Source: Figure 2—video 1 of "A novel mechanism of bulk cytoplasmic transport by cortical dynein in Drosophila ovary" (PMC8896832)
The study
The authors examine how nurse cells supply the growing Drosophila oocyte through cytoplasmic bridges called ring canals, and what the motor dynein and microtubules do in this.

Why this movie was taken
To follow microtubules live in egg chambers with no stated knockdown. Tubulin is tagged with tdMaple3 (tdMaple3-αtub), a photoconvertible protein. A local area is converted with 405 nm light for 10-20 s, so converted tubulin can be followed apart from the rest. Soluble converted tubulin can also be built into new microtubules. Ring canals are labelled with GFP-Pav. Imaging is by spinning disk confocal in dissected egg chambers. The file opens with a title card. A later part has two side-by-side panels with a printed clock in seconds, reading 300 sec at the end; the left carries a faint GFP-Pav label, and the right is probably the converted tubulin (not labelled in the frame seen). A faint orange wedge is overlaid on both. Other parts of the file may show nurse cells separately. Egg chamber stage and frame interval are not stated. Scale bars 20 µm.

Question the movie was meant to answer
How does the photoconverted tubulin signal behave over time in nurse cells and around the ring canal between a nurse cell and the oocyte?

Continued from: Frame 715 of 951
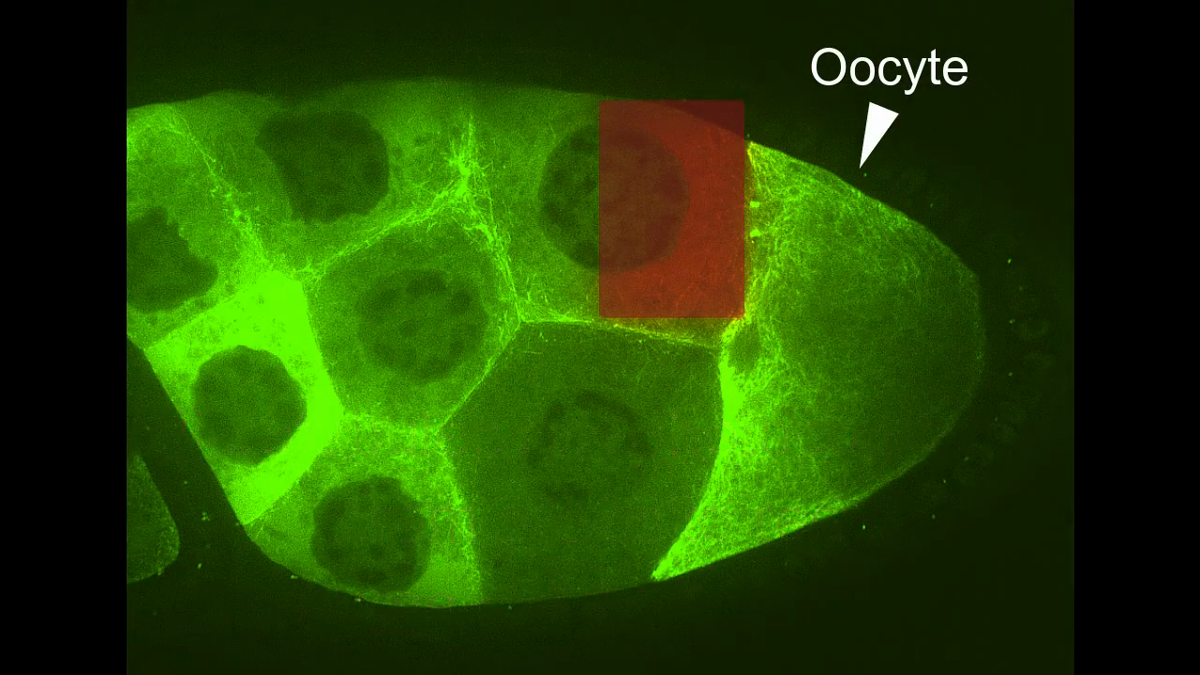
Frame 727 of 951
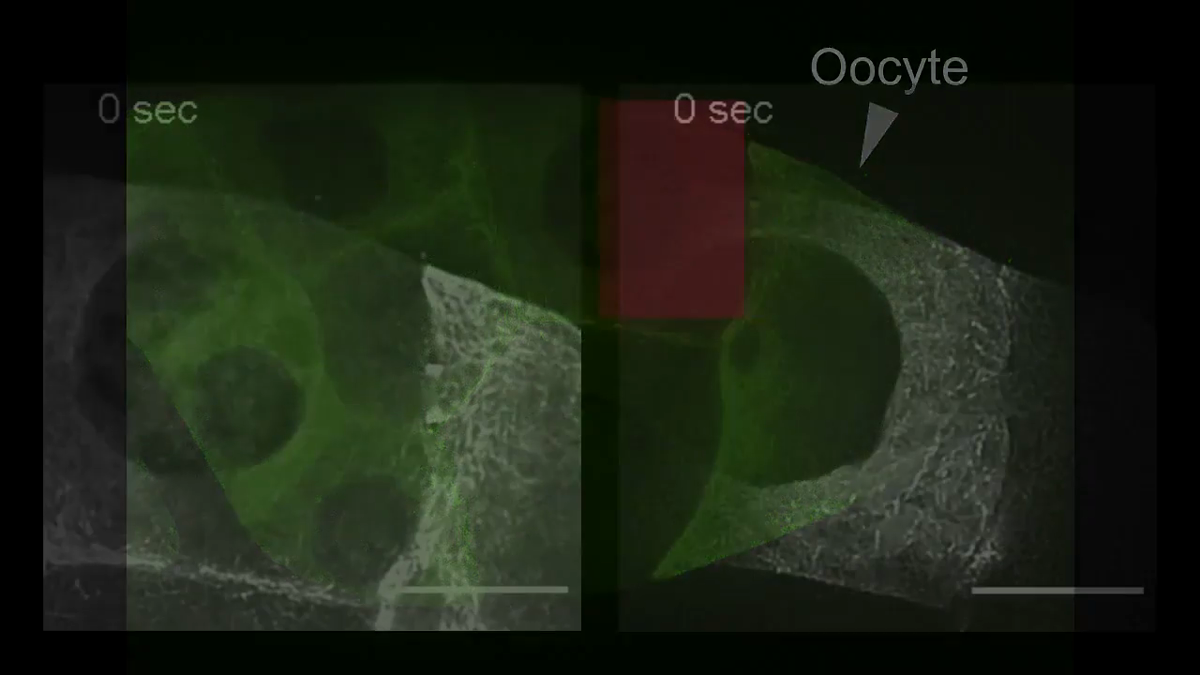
No time has passed in the egg chamber: the overview dissolves into a closer view of the same nurse cell and oocyte at 0 s, so the fading network is not microtubule loss. In the unconverted view, the oocyte's anterior cortex is packed with microtubules. The two spots on its border are about 5 µm apart, a plausible ring canal width, which supports reading them as GFP-Pav on opposite sides of a canal.

The converted tubulin starts in the nurse cell cytoplasm between nucleus and oocyte, as many short, discrete filaments rather than only haze, with some lined up along the oocyte border. It falls off sharply there and at the border with the neighbouring nurse cell. I see no clear converted filaments inside the oocyte, so scattered conversion across the border looks limited, though the dissolve could hide faint signal. Bright filaments appearing later beyond the canal would therefore favour transfer of intact microtubules; diffuse signal would suggest passage of dimers.

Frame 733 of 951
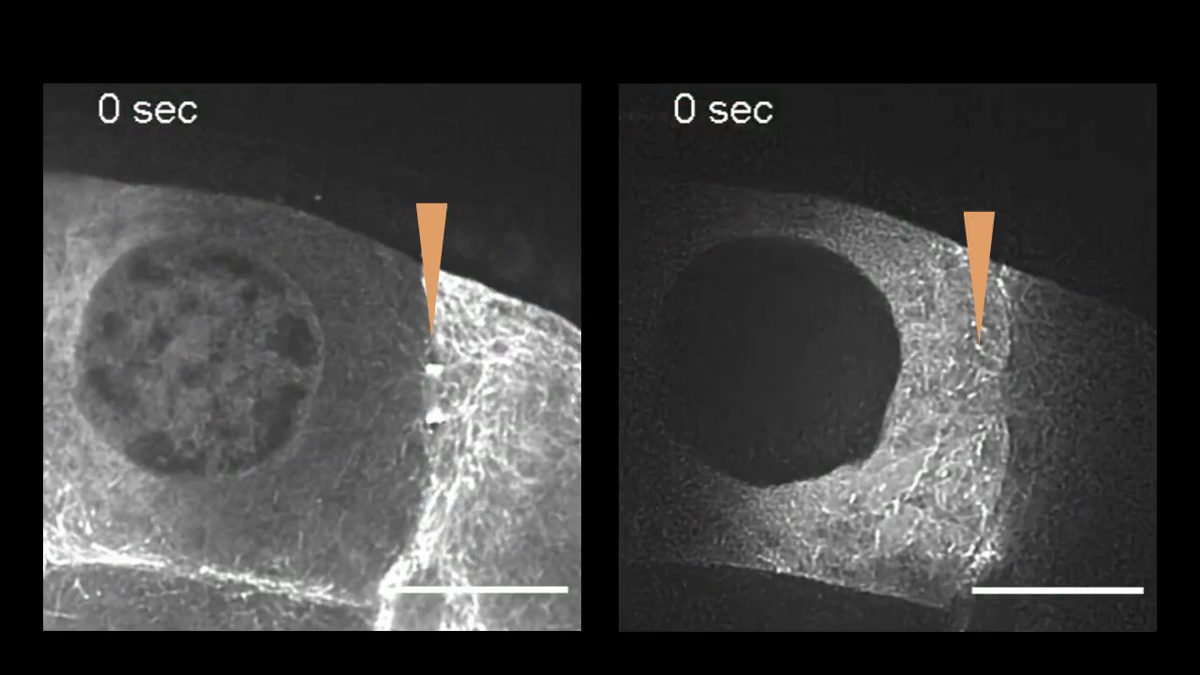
No time has passed: both views are still at 0 s, but with the dissolve over, the starting state of the nurse cell and oocyte is clear. Between nucleus and oocyte, the nurse cell's unconverted signal is dim exactly where converted microtubules are dense, so the 405 nm light probably used up much of the original form there. Some of the dimness I attributed to lower tubulin in this cell may therefore be conversion.

The nucleus excludes converted tubulin completely, yet shows mottled signal in the other view. That is probably GFP-Pav, which is known to enter nurse cell nuclei as well as mark ring canals, and it strengthens the reading of the paired border spots, about 5-6 µm apart, as a canal rim. In the unconverted view the wedge points at these spots. In the converted view the bright filaments lining the oocyte border break off at the same level, leaving a gap of about canal width: the opening itself, with no membrane to line.

The oocyte has faint, fine-grained converted signal but no distinct bright filaments, so later haze must exceed this baseline.

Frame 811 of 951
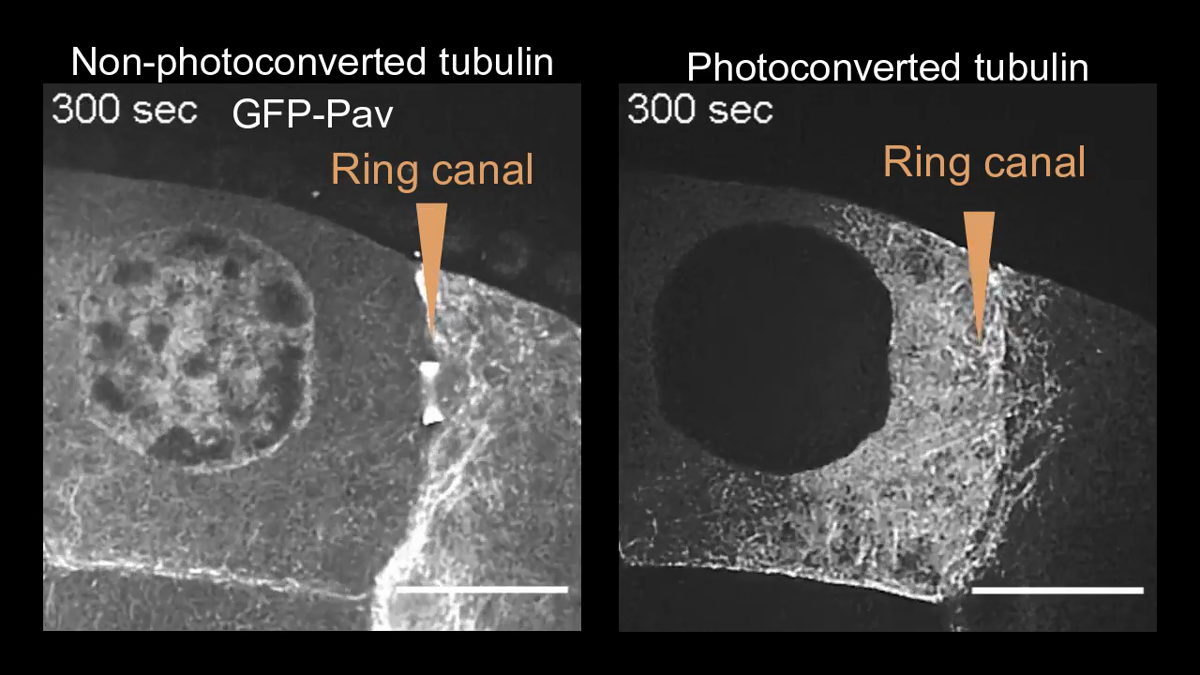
Converted microtubules are now entering the oocyte, and they appear first opposite the ring canal. Faint converted strands reach through the opening by 20-45 s, and the signal just beyond it climbs steeply from 75 s. At 95-110 s a bowed filament spans the opening and bulges about 2 µm into the oocyte, before breaking up into a spray of short pieces. The oocyte side of the border just above and below the canal stays at its starting level until about 130 s and fills only afterwards. By 300 s bright, curved filaments line the anterior cortex and reach 6-7 µm in. That order points to entry through this canal followed by spread along the anterior cortex, more than to scattered light or other canals, although no one filament is followed all the way.

Deeper oocyte cytoplasm, 10 µm or more in, gains only a faint haze, mostly within the first 100 s. Some free dimers therefore probably cross too, but they are too dilute to explain the bright pieces easily, although they could build into the dense anterior network.

The canal stays about 5.5 µm wide between its GFP-Pav edges, and the motor remains unidentified. In the nurse cell, the converted network becomes finer and more crowded and the lower cortex lights up, probably through dimer reincorporation and filament movement. The labels confirm that the wedge marks the ring canal.

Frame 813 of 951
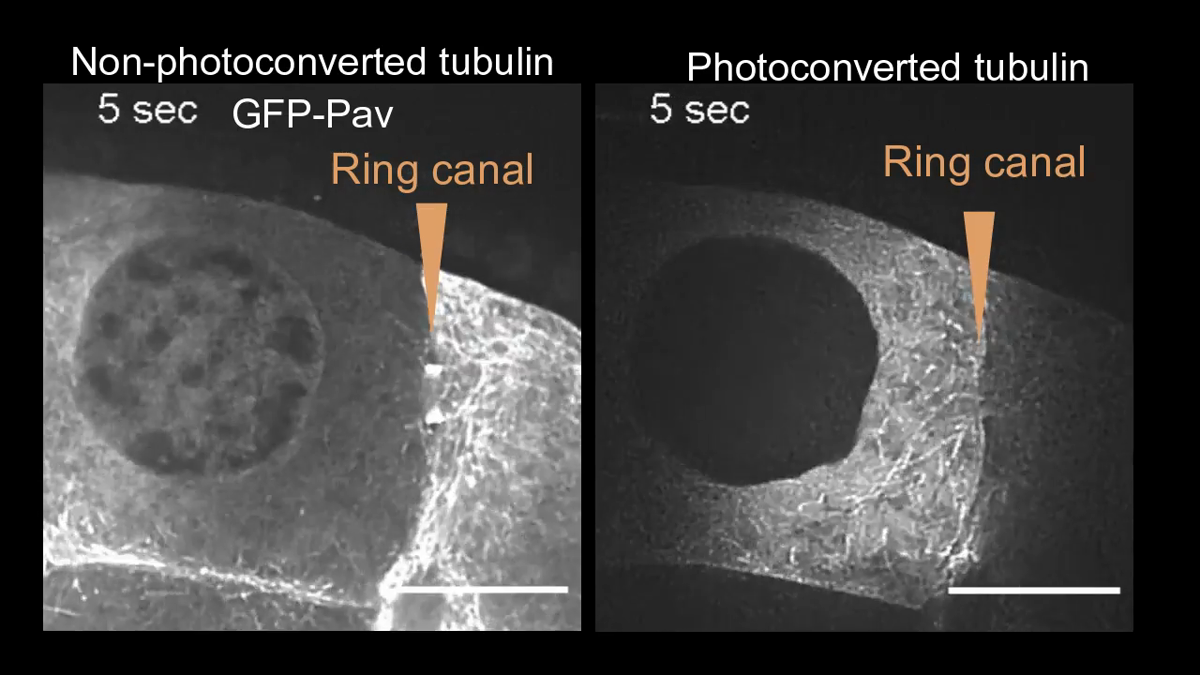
The microtubules have not been pulled back out of the oocyte: the clock has returned to 5 s and the same egg chamber is replaying, so start and end can be compared directly.

At 5 s converted filaments in the nurse cell stop at the oocyte border, and the oocyte's dense anterior network is almost unlabelled. The bright filaments there at 300 s are therefore unlikely to be microtubules converted in place by scattered light. That leaves entry of intact filaments, which their first appearance opposite the canal favours, or rebuilding from dimers that crossed.

The nurse cell starts with distinct, bent filaments several micrometres long and ends with a finer, more crowded texture of about the same overall brightness, so new polymer and haze have probably replaced some of them. Its lower cortex gains converted signal, while the neighbour below stays dark at both times, showing little exchange across that border. The unconverted oocyte network is weaker at 300 s, and so is tubulin in cells far from the canal, so bleaching probably explains much of it.

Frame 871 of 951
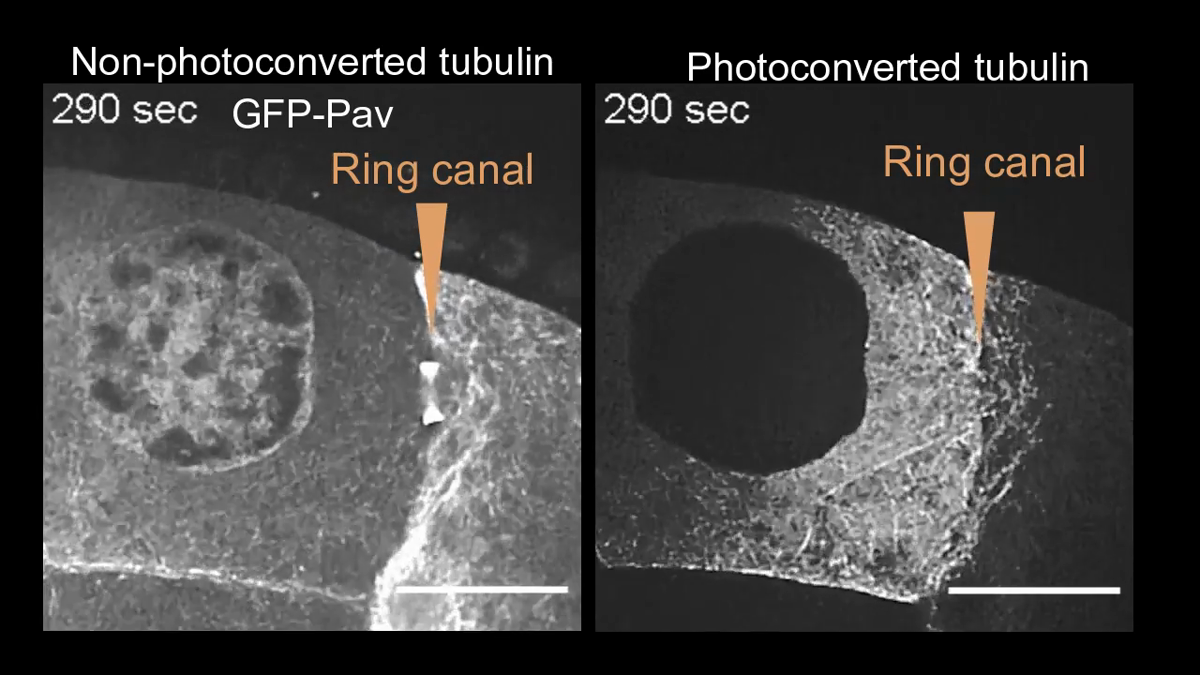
Microtubules converted in the nurse cell keep collecting in the oocyte, spreading from the canal as a slow front. On replay, bright filaments show just beyond the canal by 50-100 s, fan along the anterior cortex by 140 s, and reach about 6 µm in by 290 s. A bowed filament again fills the opening near 100 s, its arch on the oocyte side, so converted polymer is seen inside the passage even though no filament is traced from end to end. Deeper oocyte cytoplasm gains only a faint haze that soon levels off. Converted filaments also come to lie along the oocyte's dense microtubule strands toward its lower corner, so that network could be where arrivals are held or moved, or where dimers are rebuilt.

The oocyte's unconverted network fades beside the canal, but it fades as much deep in the oocyte, so bleaching explains this better than incoming material pushing it aside. Flow as well as dynein remains possible. In the nurse cell, a nearly straight converted strand now points toward the canal, as a microtubule on its way might.

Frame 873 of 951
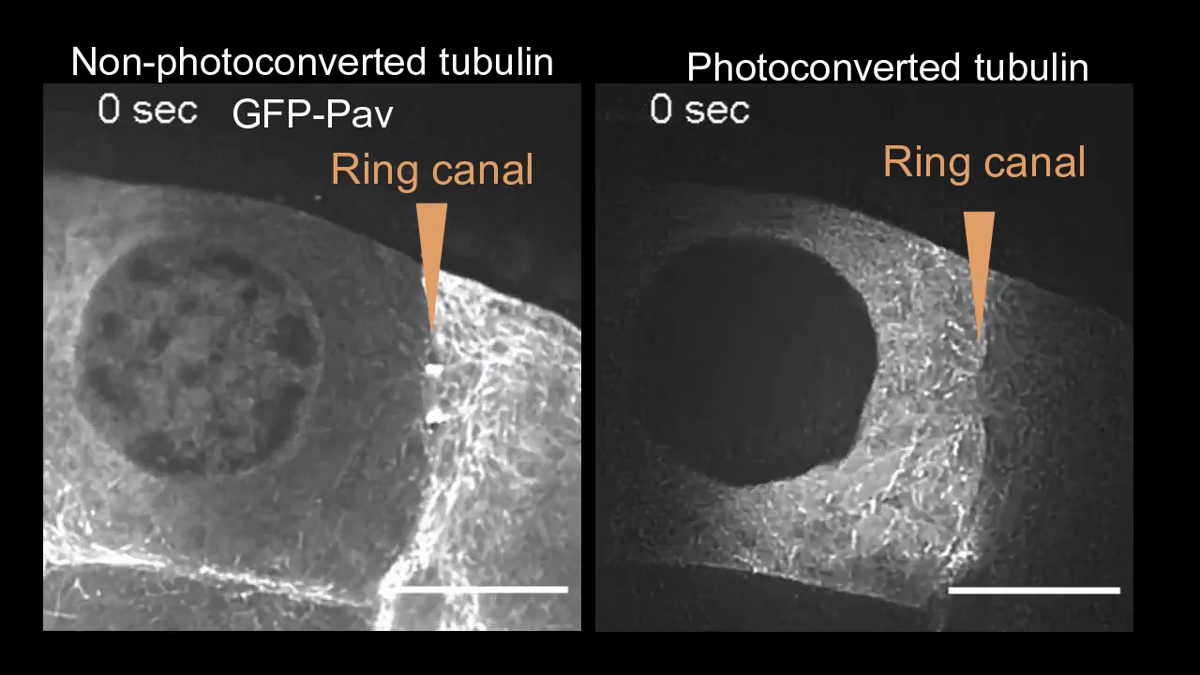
The oocyte has not lost its converted microtubules: the clock is back at 0 s and the sequence is replaying. The comparison again shows bright filaments beyond the canal only after the start, crowded there at 290 s, while the GFP-Pav edges stay about 5.5 µm apart, so the passage itself did not visibly widen.

Unconverted signal weakens along the nurse cell's lower border, in the neighbour below and deep in the oocyte as well as beside the canal, while nuclear GFP-Pav looks brighter, so much of the oocyte's thinning is probably tubulin bleaching and display scaling. The nucleus's canal-facing edge lies about 14-15 µm from the canal at both times, changing by less than 1 µm, so bulk flow is not visibly dragging the nucleus toward the oocyte. That does not exclude flow of the softer cytoplasm around it.

In the nurse cell, the zone depleted of unconverted tubulin becomes more even and finely fibrous by 290 s, while the lower cortex gains converted signal. Dimer mixing and reincorporation could explain both.

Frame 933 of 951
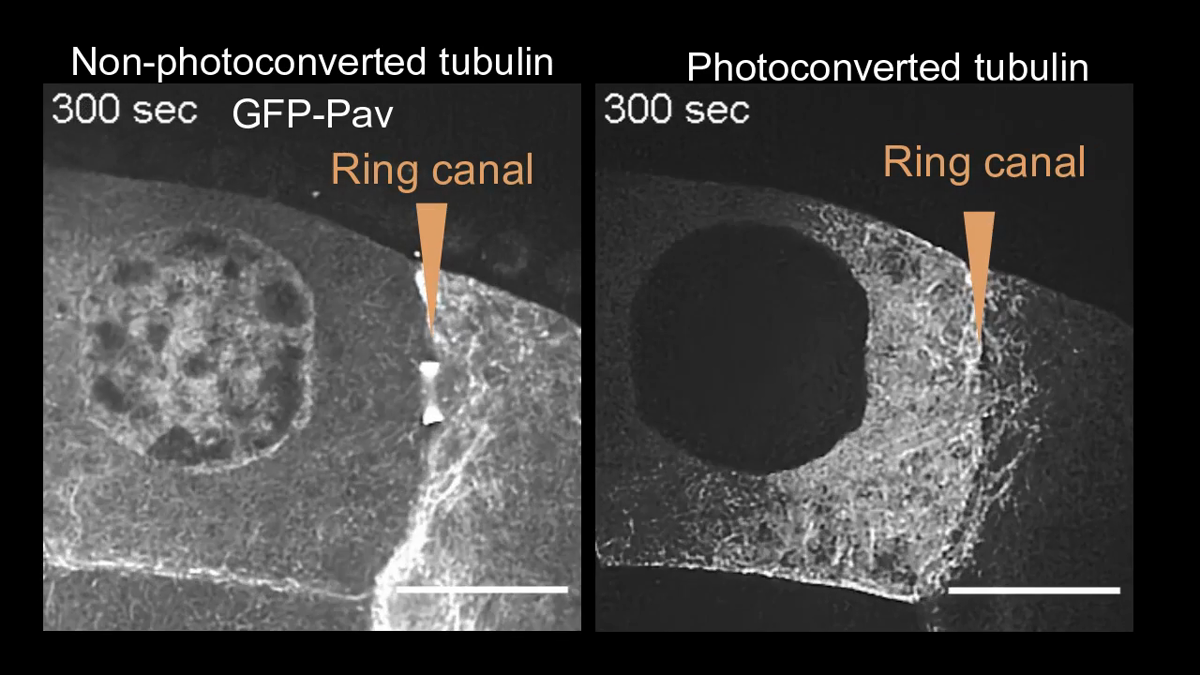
Converted polymer again builds up on the oocyte side of the ring canal. Faint strands reach through the opening in the first 20-45 s, a bowed filament fills it near 100 s, filaments beyond it are numerous by 150 s, and they reach about 6 µm in by 300 s. The border above and below the canal fills later than the stretch opposite it. This canal-first, filament-first advance favours entry of intact microtubules over dimers, though the faint haze deeper in the oocyte suggests some dimers cross too and no single filament is followed all the way. Dynein, sliding microtubules from the cortex, is a candidate motor, but nothing here tests it.

Spread within the nurse cell is not only toward the oocyte: the lower cortex lights up progressively farther from the conversion zone, and filaments appear below the nucleus by 245-300 s. Movement and reincorporated dimers could both contribute.

The strand I read as possibly heading for the canal needs care: at 245 s a straight strand of unconverted tubulin also runs to the canal's lower edge, gone by 300 s, so it may be a mixed bundle. GFP-Pav now bridges the canal edges faintly, probably a slight focal shift onto the rim.

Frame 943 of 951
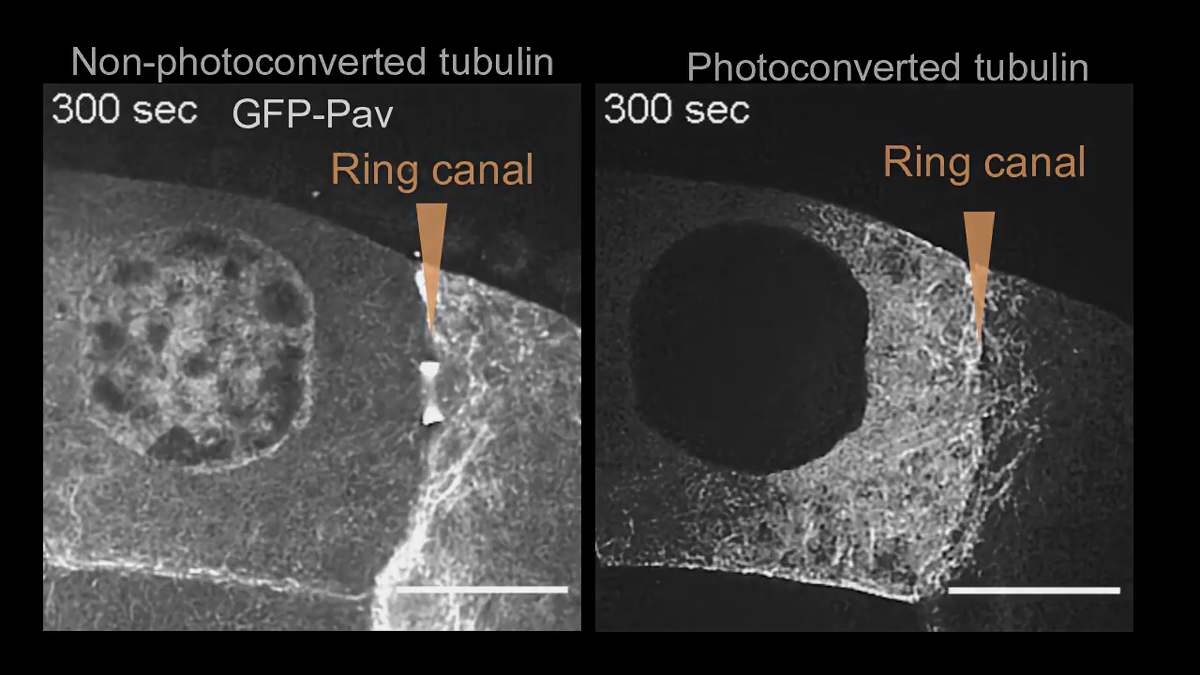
The nurse cell and oocyte do not change here: the egg chamber is held at 300 s while the movie fades out, so the slight dimming is not loss of tubulin or GFP-Pav.

The held state shows where five minutes have left the converted microtubules. They crowd the oocyte's anterior cytoplasm as short, curved pieces to about 6 µm from the border. A lone bright fleck lies roughly 11 µm in, possibly a short microtubule ahead of the rest, while the cytoplasm around it holds only a faint haze. Discrete bright pieces against so weak a haze still fit intact polymer entering through the ring canal better than free dimers spreading and rebuilding. Filaments also lie above and below the canal, where they arrived later than opposite it, so most have probably dispersed after entry.

What drives the transfer remains open. Dynein sliding microtubules from the cortex is plausible, but separating it from flow or another motor would need dynein inhibition or knockdown.

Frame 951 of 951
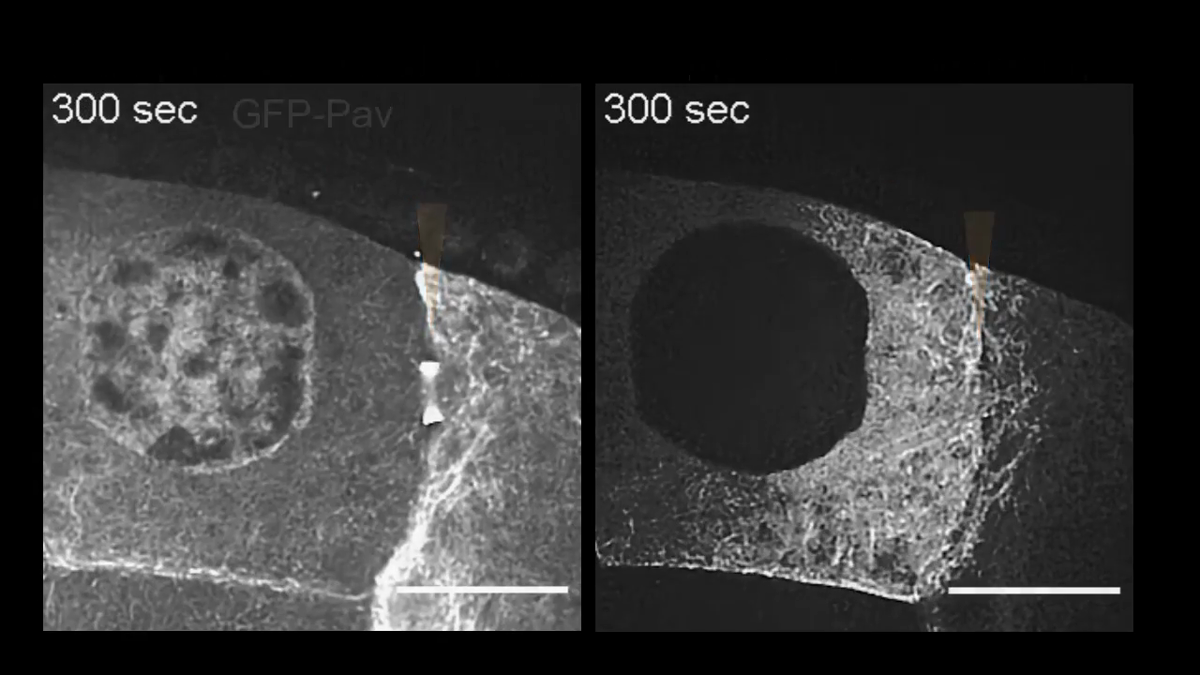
The nurse cell and oocyte do not change: the egg chamber is still held at 300 s while the captions and wedge fade.

With the wedge nearly gone, the border above the ring canal is easier to see. Converted tubulin runs along it up to the outer corner, where the oocyte's unconverted microtubules are also dense. Converted polymer therefore lies along much of the anterior border and not only opposite the canal, which fits spread after entry, perhaps with some rebuilding from dimers within the dense anterior network.

Overall, converted dimers spread quickly within nurse cells, while bright filaments keep their identity as they bend and move, and accumulate just inside the oocyte, first opposite the canal and then along the anterior cortex. That favours transfer of intact microtubules through the canal, where converted polymer was seen spanning the opening, though no single filament was traced from one cell to the other and the driving force remains untested here.

